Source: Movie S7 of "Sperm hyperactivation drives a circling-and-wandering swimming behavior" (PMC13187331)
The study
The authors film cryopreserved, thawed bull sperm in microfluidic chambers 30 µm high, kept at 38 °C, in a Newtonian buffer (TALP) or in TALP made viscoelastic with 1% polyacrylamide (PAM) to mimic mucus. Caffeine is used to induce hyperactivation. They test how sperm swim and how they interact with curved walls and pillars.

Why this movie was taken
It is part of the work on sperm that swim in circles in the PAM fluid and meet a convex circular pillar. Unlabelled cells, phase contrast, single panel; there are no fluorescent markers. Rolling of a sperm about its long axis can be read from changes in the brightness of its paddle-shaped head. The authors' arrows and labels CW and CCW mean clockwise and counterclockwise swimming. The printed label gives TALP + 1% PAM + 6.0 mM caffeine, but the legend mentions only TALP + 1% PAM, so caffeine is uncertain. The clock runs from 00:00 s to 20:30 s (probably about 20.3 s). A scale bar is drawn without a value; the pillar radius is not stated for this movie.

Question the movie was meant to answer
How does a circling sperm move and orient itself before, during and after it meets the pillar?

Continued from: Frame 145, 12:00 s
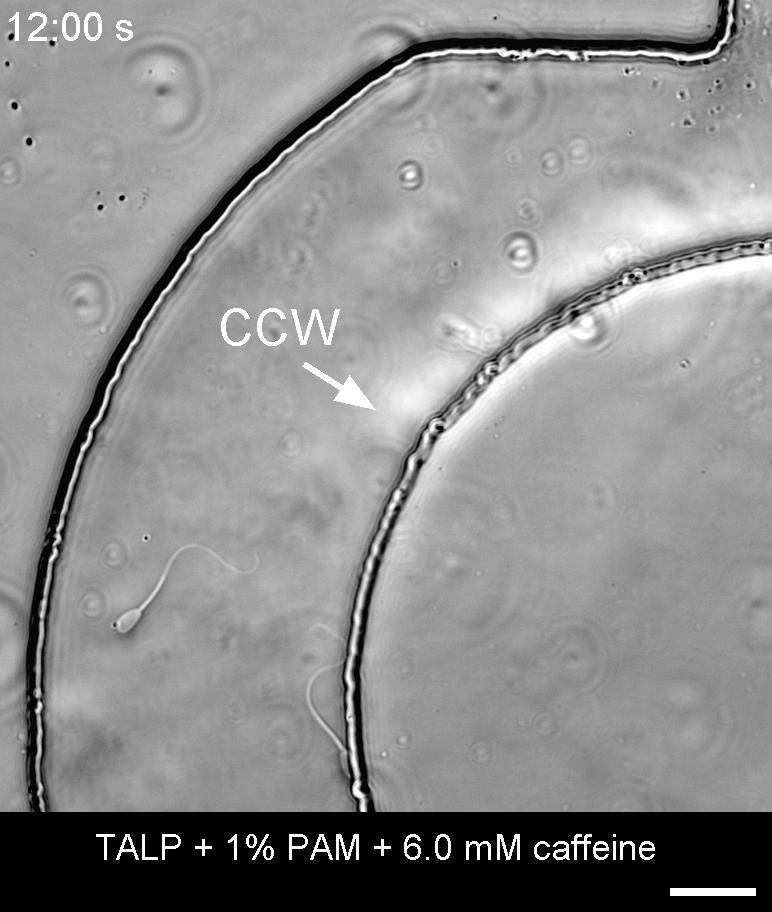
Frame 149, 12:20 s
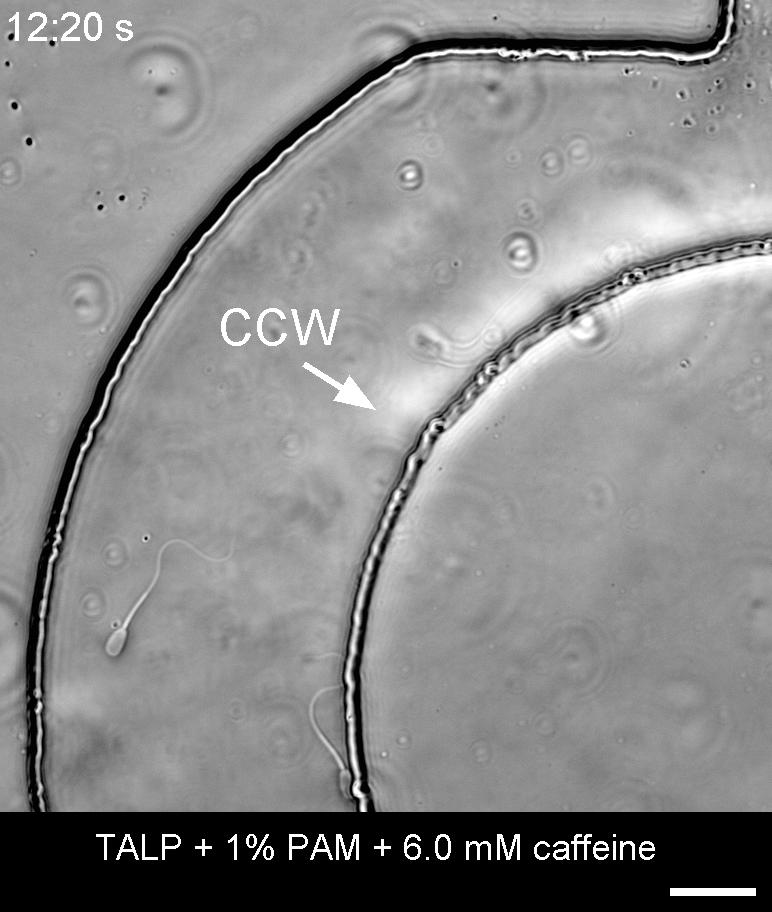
The marked sperm holds the pillar through an alternating push and release rather than a constant inward press. Over roughly one beat, its head advances about two-thirds of a head length. By 12:10 the front of the flagellum lies beside the wall, and the head runs almost parallel to it, perhaps slightly off it. As a new bend bulges into the fluid and the part behind it swings to the edge, the head turns back in. Flagellum-wall spacing may therefore favor inward tilt only during part of the beat, with the counterclockwise bias supplying the net steering, which refines my last note. The head outline broadens and narrows with this cycle, so no new roll is evident.

The comparison sperm, still face-on, turns about 15° counterclockwise and is now nearly parallel to the outer wall.

The third sperm swims clear of the pillar edge, its head yawing and its faint flagellum trailing behind. It had curved clockwise to reach the pillar, and leaving with the wall on its left fits the same handedness. If so, this cell met the same convex wall without reversing, unlike the marked sperm.

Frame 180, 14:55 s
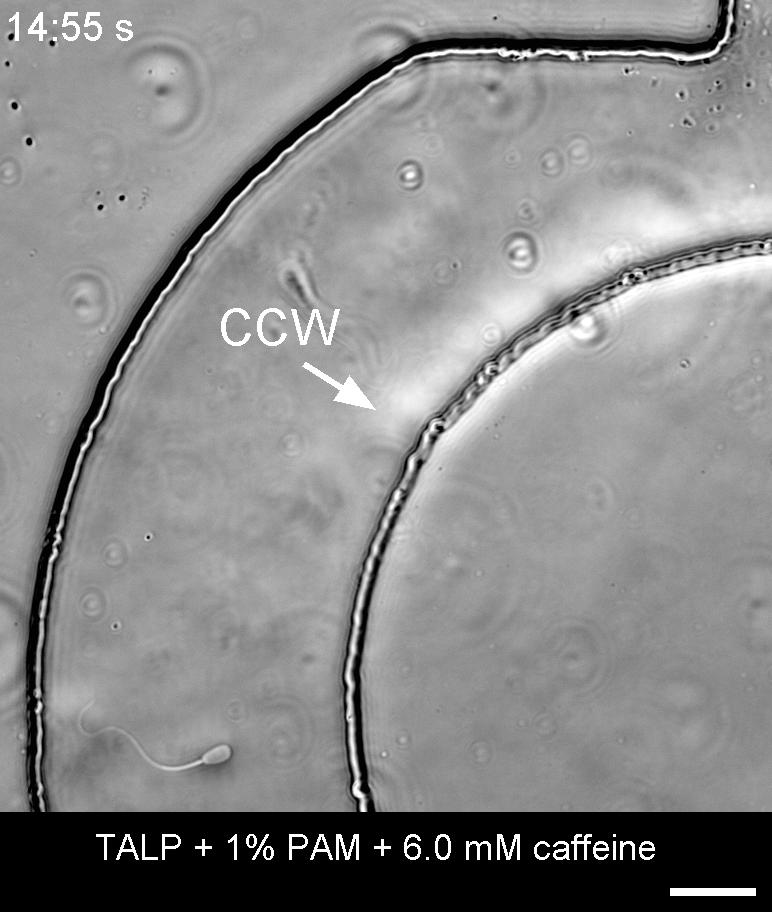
The marked sperm leaves the field still following the pillar. Its head is at the edge when last seen near 12:45, and its trailing flagellum passes along the wall until about 14:15. Attachment after the reversal therefore lasts at least six seconds, with no peeling off or second roll evident. The movie cannot show when, or whether, it later detaches.

The comparison sperm's path turns about 120° counterclockwise, from obliquely toward the outer wall to back across the channel. Its head stays broad face-on and does not touch the wall. Its rate, about 46° per second, stays close to that of its earlier turning. Since it was also heading toward the pillar near 07:25, a full circle takes about eight seconds, set by a stable beat bias without rolling.

The third sperm crosses toward the outer wall, its path veering clockwise despite the yaw. It therefore kept its handedness through its slide along the pillar, the opposite outcome to the marked sperm's. Its head's contrast changes, but blur and the overlying label leave rolling unresolved.

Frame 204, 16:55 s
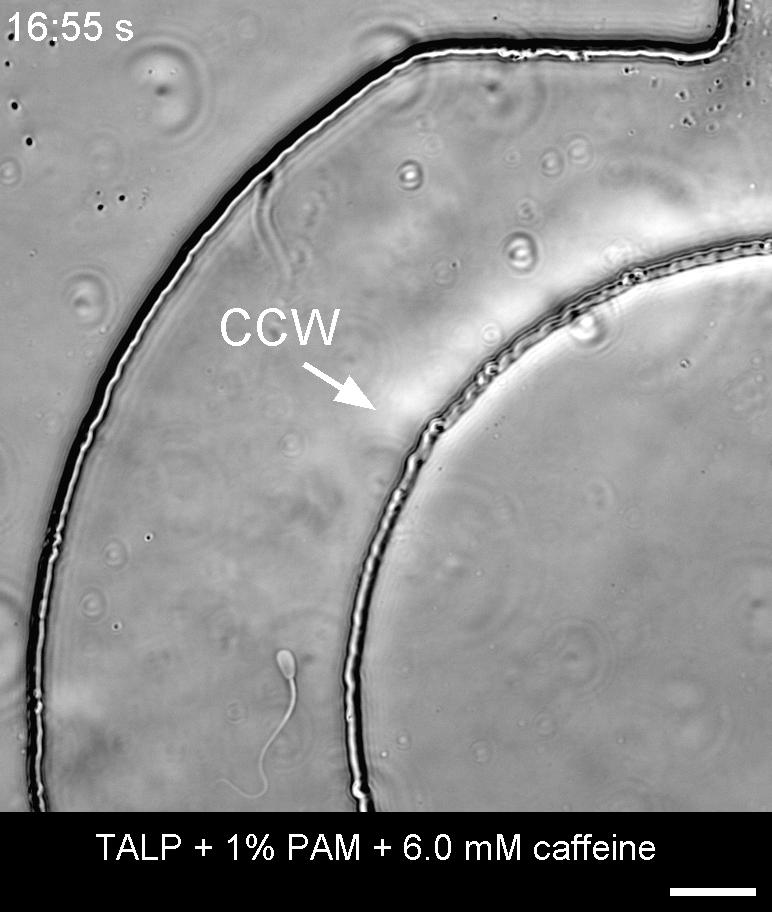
The comparison sperm continues to circle under its own lopsided beat, and its turn carries it away from the pillar before they meet. Its path turns roughly 90° counterclockwise in two seconds, from facing the pillar to running nearly parallel with its edge, about two head lengths away. The head stays broad face-on, with no sign of rolling. This is the same rate as in the previous interval, so the bias is steady and a circle takes about eight seconds. The cell's curved path is tight enough to fit within the channel, so whether it touches the pillar probably depends on where its circle is centred.

The third sperm crosses to the outer wall, and its head apparently touches the wall at the end. Its head yaws widely from side to side about every half second, a slower apparent beat than the other two cells show. Averaged over these swings, its path bends about 20° clockwise before it reaches the wall, keeping its handedness. Blur still hides whether it rolls.

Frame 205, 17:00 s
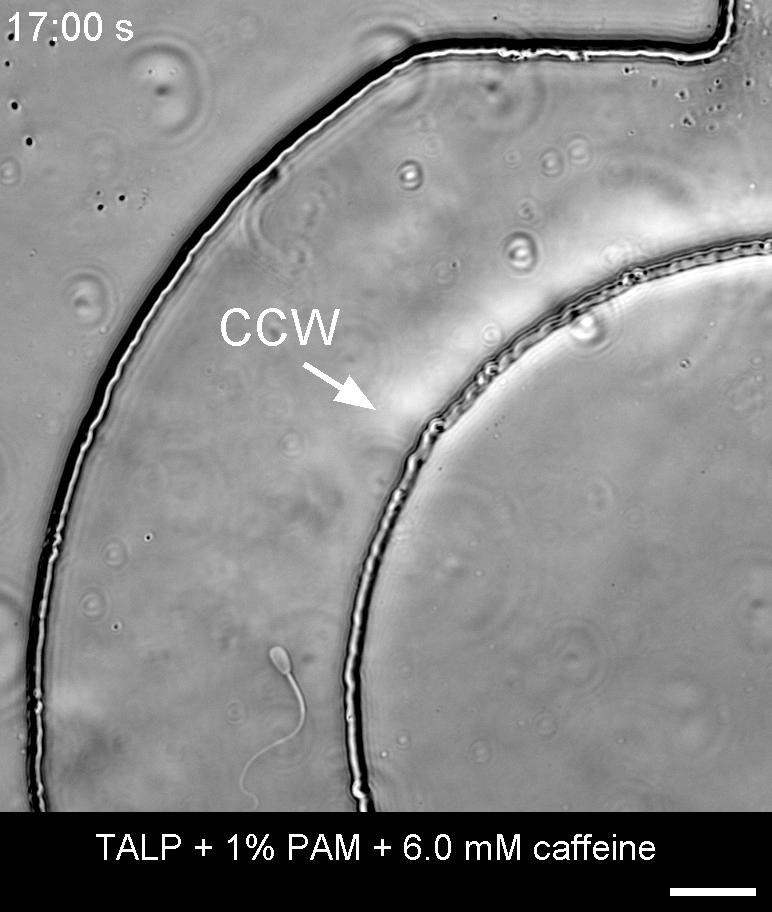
The comparison sperm drives one part of its beat tipward, and its head recoils against the moving flagellum. Over about a twelfth of a second, the bend bulging toward the pillar just behind the neck enlarges and moves back. The opposite bend behind it travels toward the tip, and the most distal bend runs off the end. The head advances about a quarter of its length and swings roughly 20° counterclockwise, several times faster than its average turning. Most of that swing is therefore probably beat-linked wag, with only a small share left as net turn after a full cycle. The head remains broad face-on, so no roll accompanies it.

The third sperm keeps its blurred head at the outer wall while its flagellum sweeps sideways and its head turns more along the wall. This supports the contact I suspected, but a single sweep cannot separate reorientation by the wall from ordinary yaw, and rolling remains unreadable.

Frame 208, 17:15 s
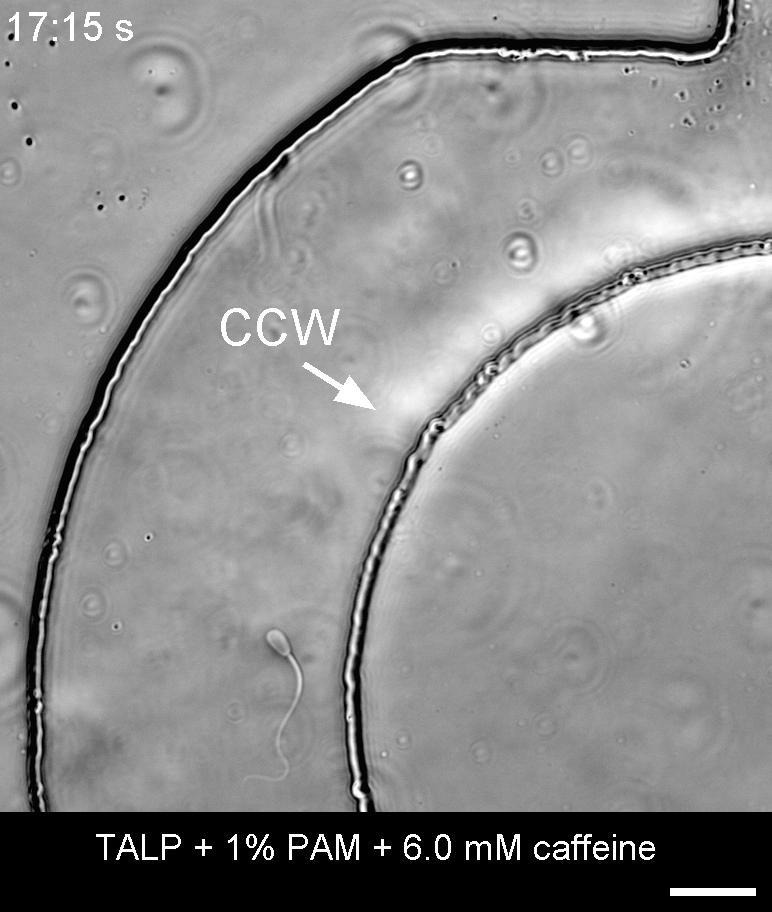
The comparison sperm completes most of one beat, and its head wags as bends pass along the flagellum. The earlier counterclockwise swing first reverses: the head turns clockwise by about 20° as the large pillar-side bend travels tipward. It then swings back past its starting direction as a new bend on that side forms behind the neck. This supports reading the rapid turning as recoil around a slower circling bias. The head advances about two-thirds of its length, staying broad face-on with no roll.

The third sperm slides along the outer wall by a similar distance, its head rocking but staying at the edge. Wall contact therefore redirects it without stopping it, while its flagellum, sweeping in the fluid, probably keeps supplying thrust. Its flagellar shape changes substantially within this quarter second, about half of its apparent beat. Blur and the wall's dark edge still hide any roll.

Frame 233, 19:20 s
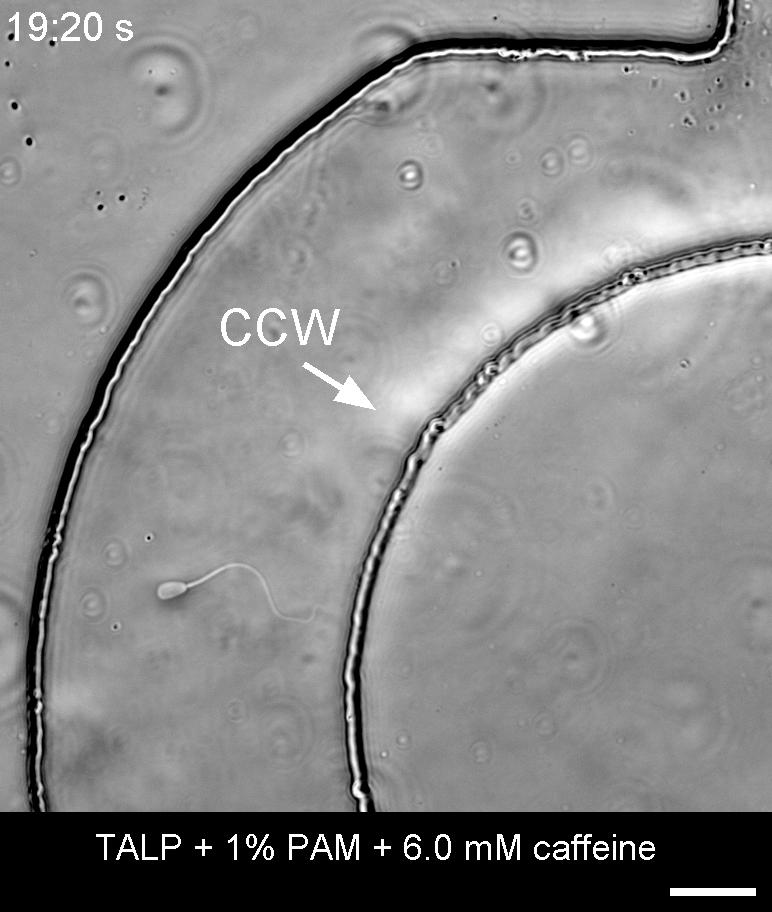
The third sperm begins to lift off the outer wall after sliding along it. Its head stays pressed to the edge until about 18:40, then by 19:00 a blurred paddle appears just inside the wall and remains slightly off it at 19:20. The wall is concave to this cell and keeps turning into its path, which favors contact. With the wall on its left, however, the clockwise bias it has kept since leaving the pillar would steer it off, the reverse of the marked sperm's inward steering at the convex pillar. The gap is under a head length, so this may be only a yaw within the beat, and the contrast change may reflect leaving the wall's optical edge rather than a roll.

The comparison sperm keeps circling counterclockwise, face-on and untouched. Its head axis turns roughly 60° in two seconds, whereas its path and the line from tail to head turn nearly 90°; differing beat phase probably explains the gap. Both cells advance about four head lengths, so sliding again costs little speed.

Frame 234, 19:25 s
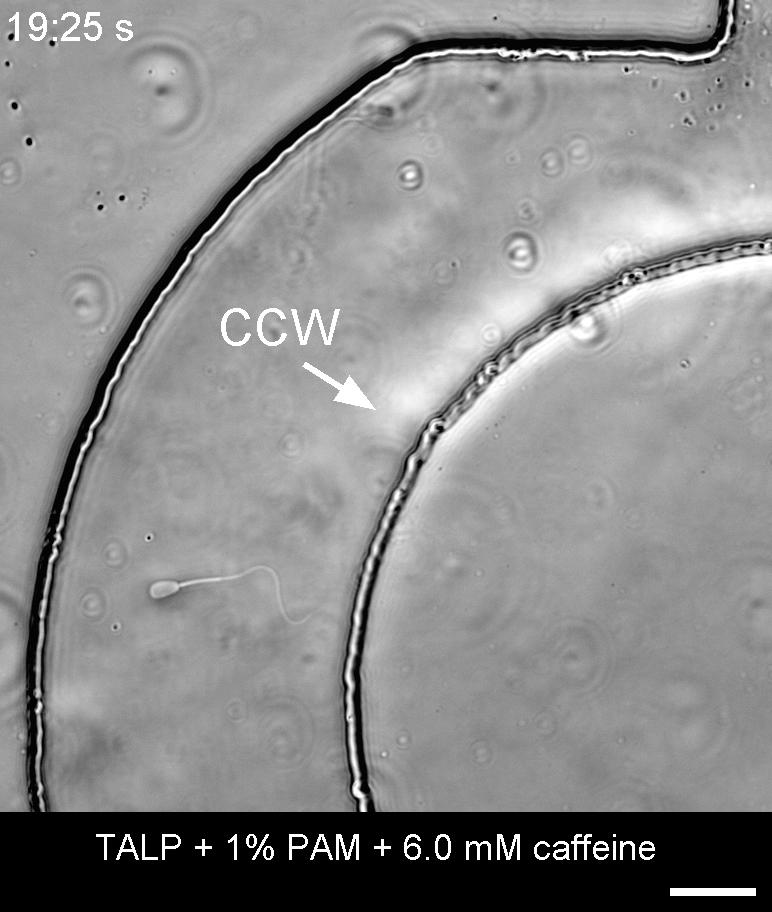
The comparison sperm passes a bend tipward and gains thrust, while its head barely turns. Over about a twelfth of a second, the crest bulging toward the outside of its circle moves back by nearly a head length, and the head advances about a quarter of its length. The midpiece, curved at first, is almost straight once that bend has moved on, probably because dyneins on the opposite side of the axoneme are taking over to start the next bend. The head axis changes by only a few degrees, unlike the roughly 20° swing near 17:00, so this is probably near a turning point of the wag and says little about net circling. The head stays broad face-on, with no roll.

The third sperm's blurred head appears to shift slightly farther inward from the outer wall. This weakly supports lift-off, but the shift is small enough to be yaw, and rolling remains unreadable.

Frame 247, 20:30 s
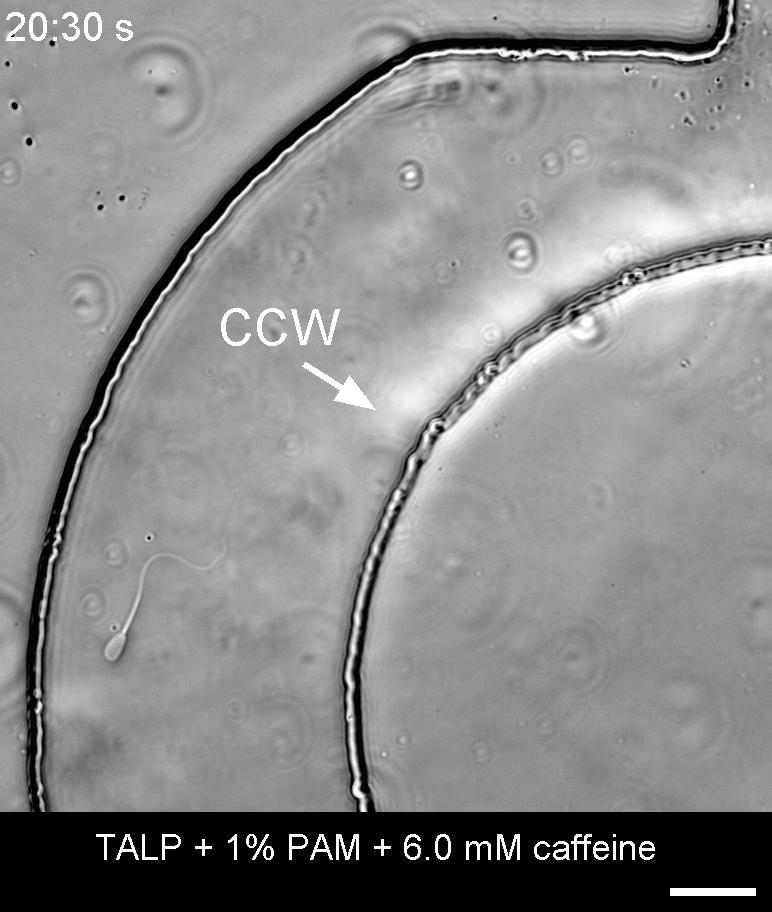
The comparison sperm is still circling on its own asymmetric beat as the movie ends. Its head axis and the line from tail to head turn roughly 45–55° counterclockwise in just over a second, within the earlier range. Each beat overlays a wag: the head swings past the average heading to point almost straight along the outer wall near 20:20, then recoils clockwise by 20–30°. It advances about three head lengths, untouched by either wall and face-on throughout, so no roll accompanies its stable handedness.

The third sperm advances a little over two head lengths and now lies about one head length inside the outer wall. This separation exceeds its yaw, so lift-off is now better supported, probably through its continued clockwise turning, but blur still hides any roll.

Together, the untouched cell keeping its handedness and the marked cell reversing after its pillar-side roll suggest that contact triggered the flip, and that the new counterclockwise bias then held the cell to the convex wall. The third sperm slid along both walls and stayed clockwise, so contact alone does not guarantee a flip. A single reversal cannot show how reliably it happens.

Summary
Dynein-driven bends travel down each sperm's flagellum and push the cell forward, while a lopsided beat makes a cell that does not roll swim in circles. The marked sperm turned clockwise toward the convex pillar, met it at about 02:35–02:55 and stalled there briefly. As it moved along the edge, its flat head appeared edge-on near 04:00, near 04:45 and at 05:35–05:50, then opened face-on and in focus by 06:00. It had begun to peel away clockwise, but its turning reversed to counterclockwise, which steered it back to the pillar by about 06:35. It slid along the edge until its head was last seen near 12:45, with no clear second roll. Its bias probably oversteered into the wall, with contact limiting the turn. The comparison sperm touched nothing and stayed face-on, circling counterclockwise about two and a half times at roughly eight seconds per circle. The third sperm made one clockwise loop, sliding along the pillar for about two seconds and along the outer wall twice, and left each time. Blur hid whether it rolled, but its handedness did not change.

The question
The movie answers this partly. Before contact, the marked sperm curves clockwise toward the pillar (00:00–02:35). At the pillar, its head repeatedly passes edge-on (04:00–05:50) and opens face-on by 06:00, after which its mean heading swings from outward to inward (06:25). It then follows the convex edge counterclockwise, rocking between near-parallel and slightly inward (08:00, 11:35). The reversal and sustained sliding are clear. The roll is well supported, and in other work infrequent rolls switch bull sperm between clockwise and counterclockwise (PMC8387022). The exact flip is not resolved, because the cell also changes depth and the pillar edge alters head contrast. Whether contact caused the roll is inferred from one event. The third sperm reached the same stretch of pillar by a similar clockwise path, did not reverse, and left (09:10–12:20). Contact is therefore not sufficient for a flip, while handedness goes with whether the cell stays or leaves. The marked cell's detachment is not seen, because it leaves the field still at the pillar.

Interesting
1. Handedness goes with depth. The blurred marked and third sperm turned clockwise, and the focused comparison sperm counterclockwise. The marked cell changed both focus and direction around its roll, and the third cell changed direction at neither wall. Perhaps cells at the chamber floor and roof circle oppositely, so the roll may also move a cell between surfaces. Confidence is moderate with three cells; depth-resolved tracking of many cells would test it.

2. Sliding seems to cost little speed: the marked and comparison cells both cover a little over two head lengths per second. Yet contact holds the turn to about 9° per second, against about 43° for the comparison cell. A lopsided beat could thus become persistent boundary-following. Confidence is moderate, since the marked cell's free turning rate after the flip was hardly seen. Pillars of different radii, with speed and beat measured before and during contact, would test it.

3. The comparison sperm's circle hardly drifts over two and a half turns, its centre shifting by about a third of a head length, even though its flagellum crosses the marked cell's at 11:35. The bias may be intrinsic and stable. Confidence is good for this cell, low for generality; longer recordings with varied calcium or caffeine would test it.

